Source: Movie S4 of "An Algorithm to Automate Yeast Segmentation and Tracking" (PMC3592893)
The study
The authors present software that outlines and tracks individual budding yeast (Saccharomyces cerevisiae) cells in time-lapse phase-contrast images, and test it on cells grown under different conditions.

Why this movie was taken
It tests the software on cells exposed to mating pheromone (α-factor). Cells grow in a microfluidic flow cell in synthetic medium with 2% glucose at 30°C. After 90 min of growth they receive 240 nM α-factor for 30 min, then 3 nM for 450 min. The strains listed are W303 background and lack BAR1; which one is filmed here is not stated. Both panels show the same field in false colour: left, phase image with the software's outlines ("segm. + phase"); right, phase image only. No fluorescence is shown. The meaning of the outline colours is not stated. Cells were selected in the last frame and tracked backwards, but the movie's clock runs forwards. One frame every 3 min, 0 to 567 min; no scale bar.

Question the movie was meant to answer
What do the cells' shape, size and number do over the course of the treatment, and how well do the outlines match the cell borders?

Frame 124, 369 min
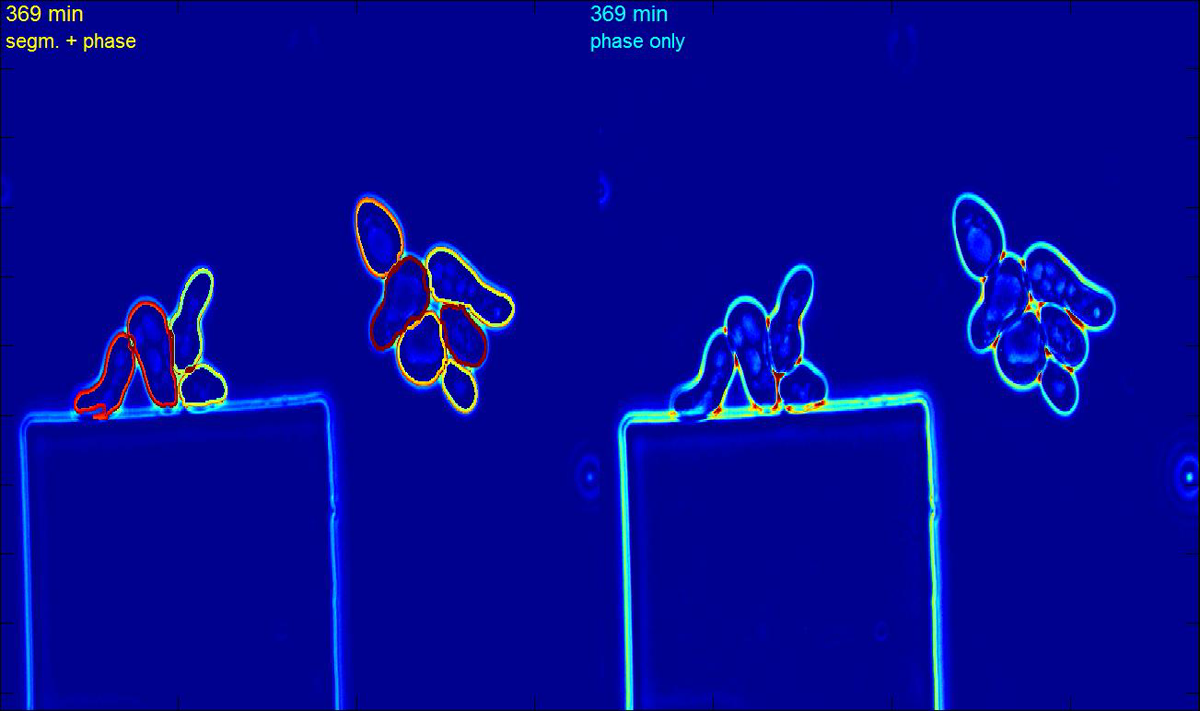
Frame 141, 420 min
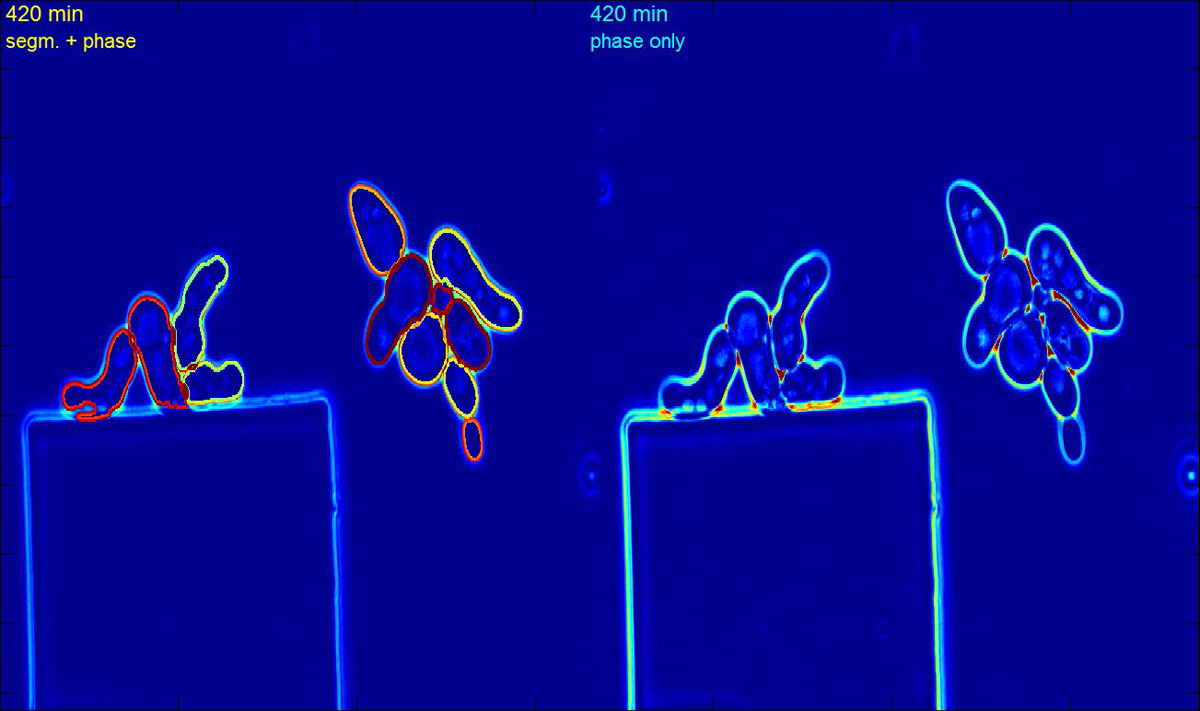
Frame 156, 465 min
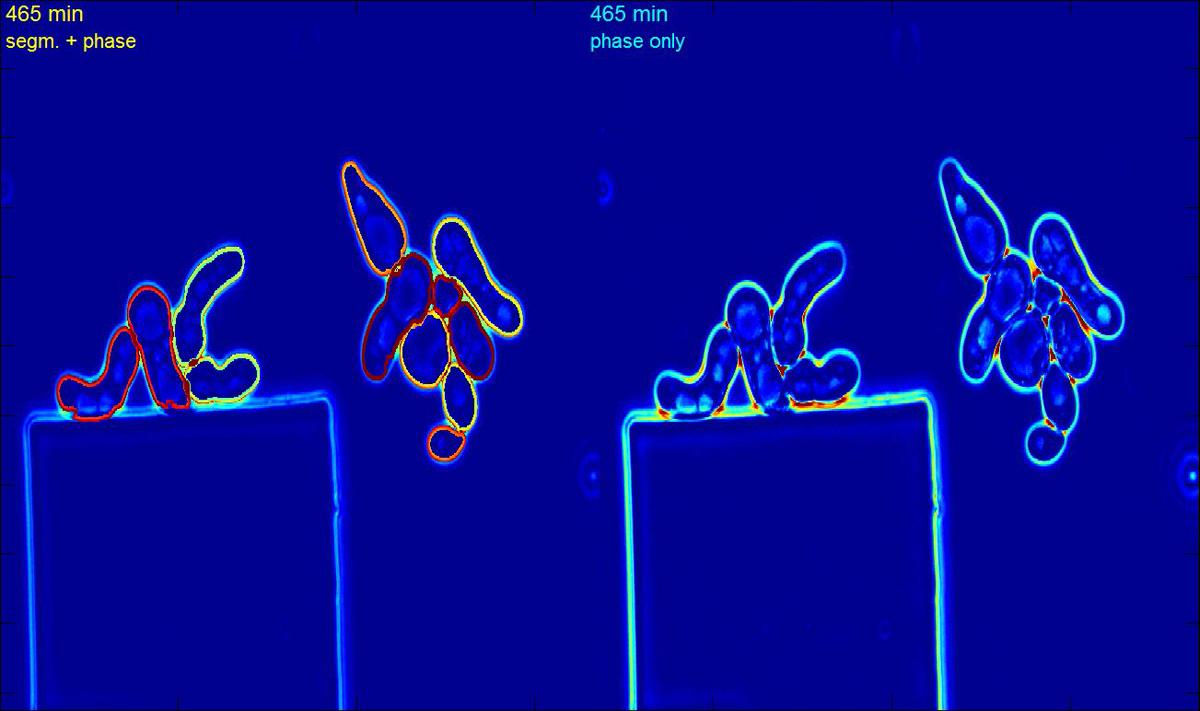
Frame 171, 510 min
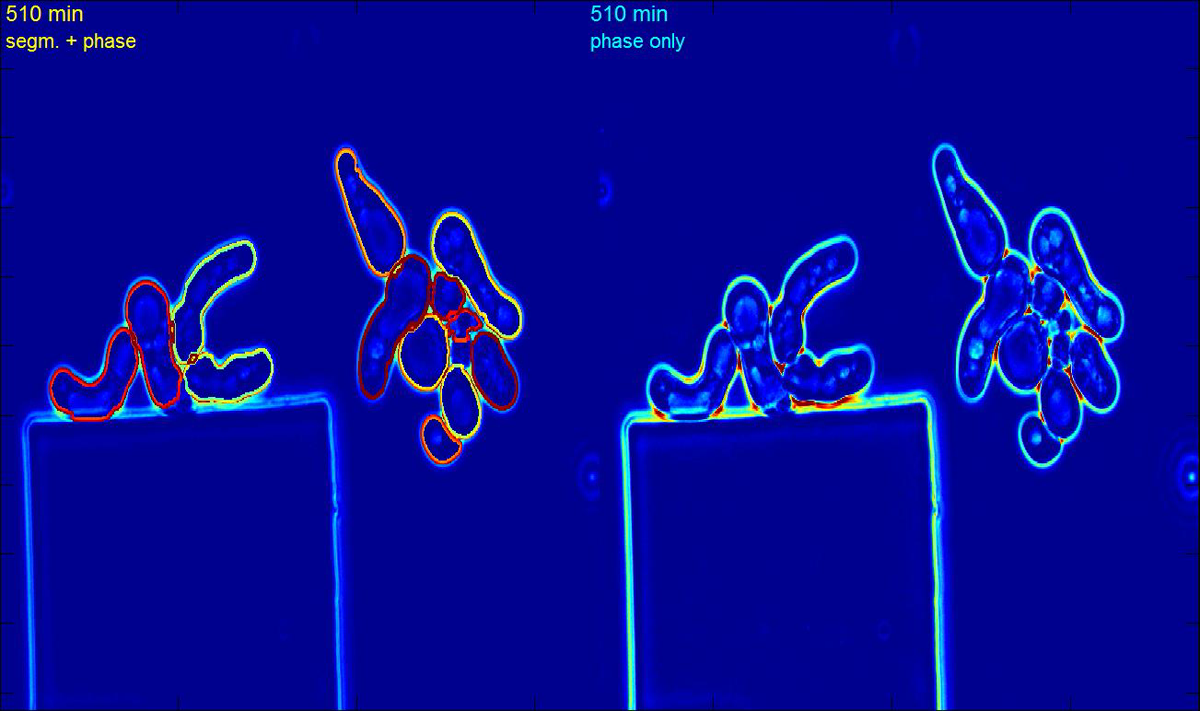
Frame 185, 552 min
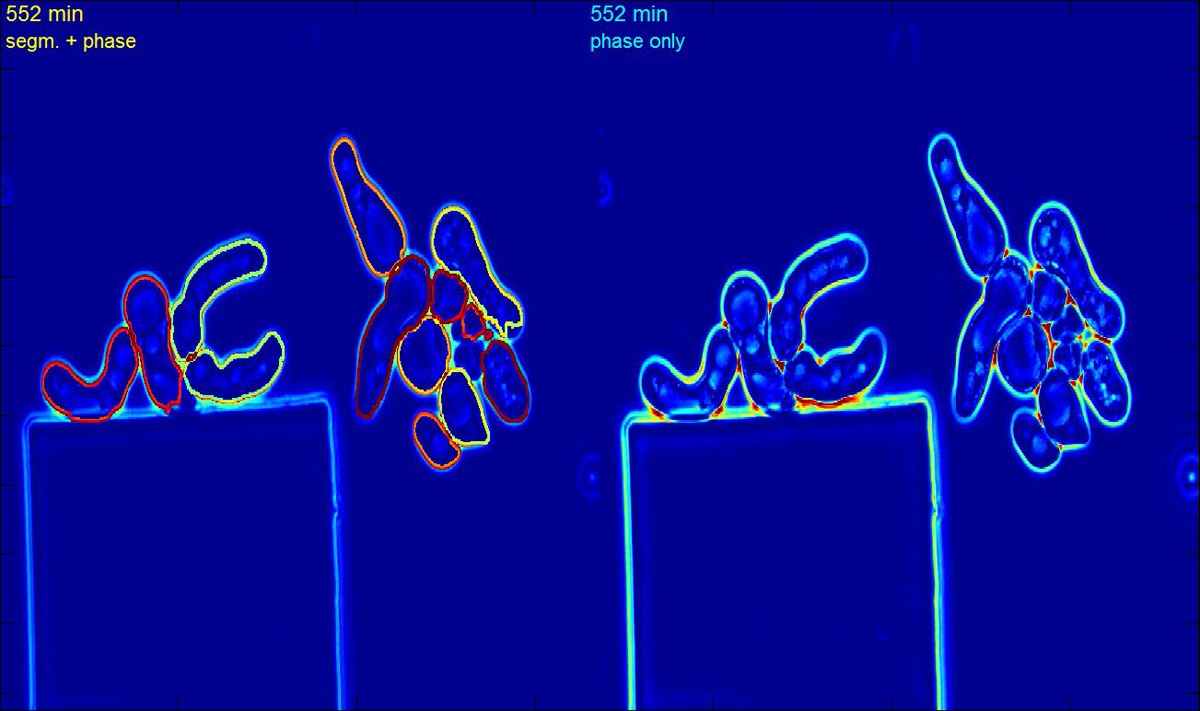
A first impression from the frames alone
Budding at 3 nM is confined to one unprojected cell and her first bud, among arrested relatives. Seen: the count holds at nine for about 200 min. Then the founding daughter, who stays rounded and never makes a tip, probably buds at 300 min and about 387 min. Her first bud itself buds by 384 min and most likely again by 558-567 min. Cells touching her keep projections or elongated shapes, and no bud is seen in the round mother's family. Known: Start is switch-like, because Cln-Cdk activity antagonises Far1 and Ste5. Other work cited in the notes finds that cells that have shmooed do not bud later. Inference: a heritable difference (low Far1, high Cln, weak signalling) or a choice made before polarity settled may set the lineage apart. Contacts and medium are largely shared within the cluster, so a local fall in pheromone alone is a poor explanation. With one lineage, chance is not excluded.

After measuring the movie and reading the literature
One arrested yeast cell resumes budding under pheromone
In low mating pheromone, one of nine yeast cells clearly starts budding again and at least one of its daughters buds too, but the budding cannot be shown to be limited to that family, and escape with partial inheritance is already described.

The exclusivity claim does not hold up. Six new cells appear from 300 minutes. Four come from the founding daughter or her first bud, one probably comes from her second daughter, and one has no identifiable mother. In the last three frames a projected relative opens its rim near its base, from 0.38 to 0.05, as deep as when the founding daughter budded. The movie ends too soon to call it a bud. The tests of cause cannot be run: there are no reporters, no control without the strong pulse, and one escaping founder.

What is seen is simpler. Two small families receive a strong pheromone pulse at 90-120 minutes and then 3 nM. Nine cells are present by 111 minutes and no new bud is seen until 300 minutes. Most cells elongate or project. One of nine, the founding daughter, keeps an oval shape without a tip (aspect ratio 1.39-1.54 over 93 tracked frames). At 300 minutes her rim opens and a bud emerges, while the neighbour's rim stays whole. She buds again at about 387 minutes. Her first bud itself buds at 384 and 555-567 minutes.

Of three offspring old enough to score, one buds, one probably does, and a granddaughter has not after 180 minutes. That granddaughter's lengthening is partly open to doubt, since she reorients earlier. The four cells of the other family show no bud.

The source paper does not discuss escape in the passages read. Figure 5D plots when 40 tracked cells first appear. Four of about ten late appearances match this field; those near 200, 245, 460 and 470 minutes do not, so new cells also arose elsewhere. Mothers are not given. The three other movies are untreated colonies.

The nearest paper opened describes escape from 7 nM pheromone, mothers that keep budding, and about half of first daughters doing the same. The budding-to-projecting transition lies near 1 nM. Published escapers usually project first, which differs from this cell and contradicts the first reader's note that projected cells never bud later.

A heritable difference remains possible but untested. A simpler confound is that every cell born after 300 minutes missed the strong pulse. I rate this as one example of known escape from arrest, seen in one clone, with modest interest.

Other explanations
Likelihoods overlap; they are judgements.
1. History, not lineage, about 45%: cells born after 300 min never met the 240 nM pulse and may arrest less firmly. For: true of all six new cells. Against: does not explain D, budded during the pulse like most of the nine; D2a's non-budding. Untested.
2. Chance of one early escaper plus normal mother cycling, about 35%. For: one founder of nine. Against: D2's budding, and probably I1's, needs a daughter-level cause as well.
3. Stable heritable low-Far1/high-Cln state existing before the pulse, about 10%. Against: earlier daughter D1 elongates with no assigned bud; D2a does not bud. Untested.
4. Local fall in pheromone, about 10%. Against: flow cell, bar1 cells, touching neighbours project. Not measured.
5. Cell size. D is 2050 px at 297 min, among the largest; the projected upper-right cell measured 2113 against D's 1876 px at 267 min, in one frame. Size alone looks insufficient.
6. Tracking or focus artefact: rejected for 300, 384, 387 and 555 min events, seen in the phase panel; possible for I3's abrupt appearance.
7. MET3pr-CLN2 leakage: untested; strain unstated; shared by all cells.

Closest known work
Nearest, PMC9917509 (opened): bar1 cells in a similar flow device at 7 nM; mothers escape and keep budding; about 50% of first daughters inherit release, under 15% later. Same: escaper buds repeatedly and first daughter buds. Differs: dose, no pulse, other strain; escape there is described after shmooing; here second daughter I1 probably buds.
PMC5349228 (opened): review; cells shmoo, escape and keep budding, daughters respond again. Conflicts with the note that shmooed cells do not later bud.
PMC4831791 (opened): uniform low pheromone, transition at 1.02 nM; no lineage result in passages read.
Doncic and Skotheim work on this kind of pulse was searched for and not returned; recalled leads only, so not excluded as prior description.
Left as new: at most one unprojected escaper with a probable second budding daughter.

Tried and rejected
300 min bud from elongated neighbour D1: rejected, its rim stays whole. Mother of I3: not resolved. Size as the selecting factor: looks insufficient, weak test. Outline tracking: D2 followed for only 4 frames, I1 for 20, D1 for 33 with jumps; not used as proof. Aspect ratio fails for bent cells: a left-cluster daughter falls from 3.1 to 1.66 while visibly bending, so it can miss projections; D's lack of a tip was therefore also judged by eye. Red loops below a left-cluster cell in the supplied overview have no matching bud in phase. Control movies cannot test escape.

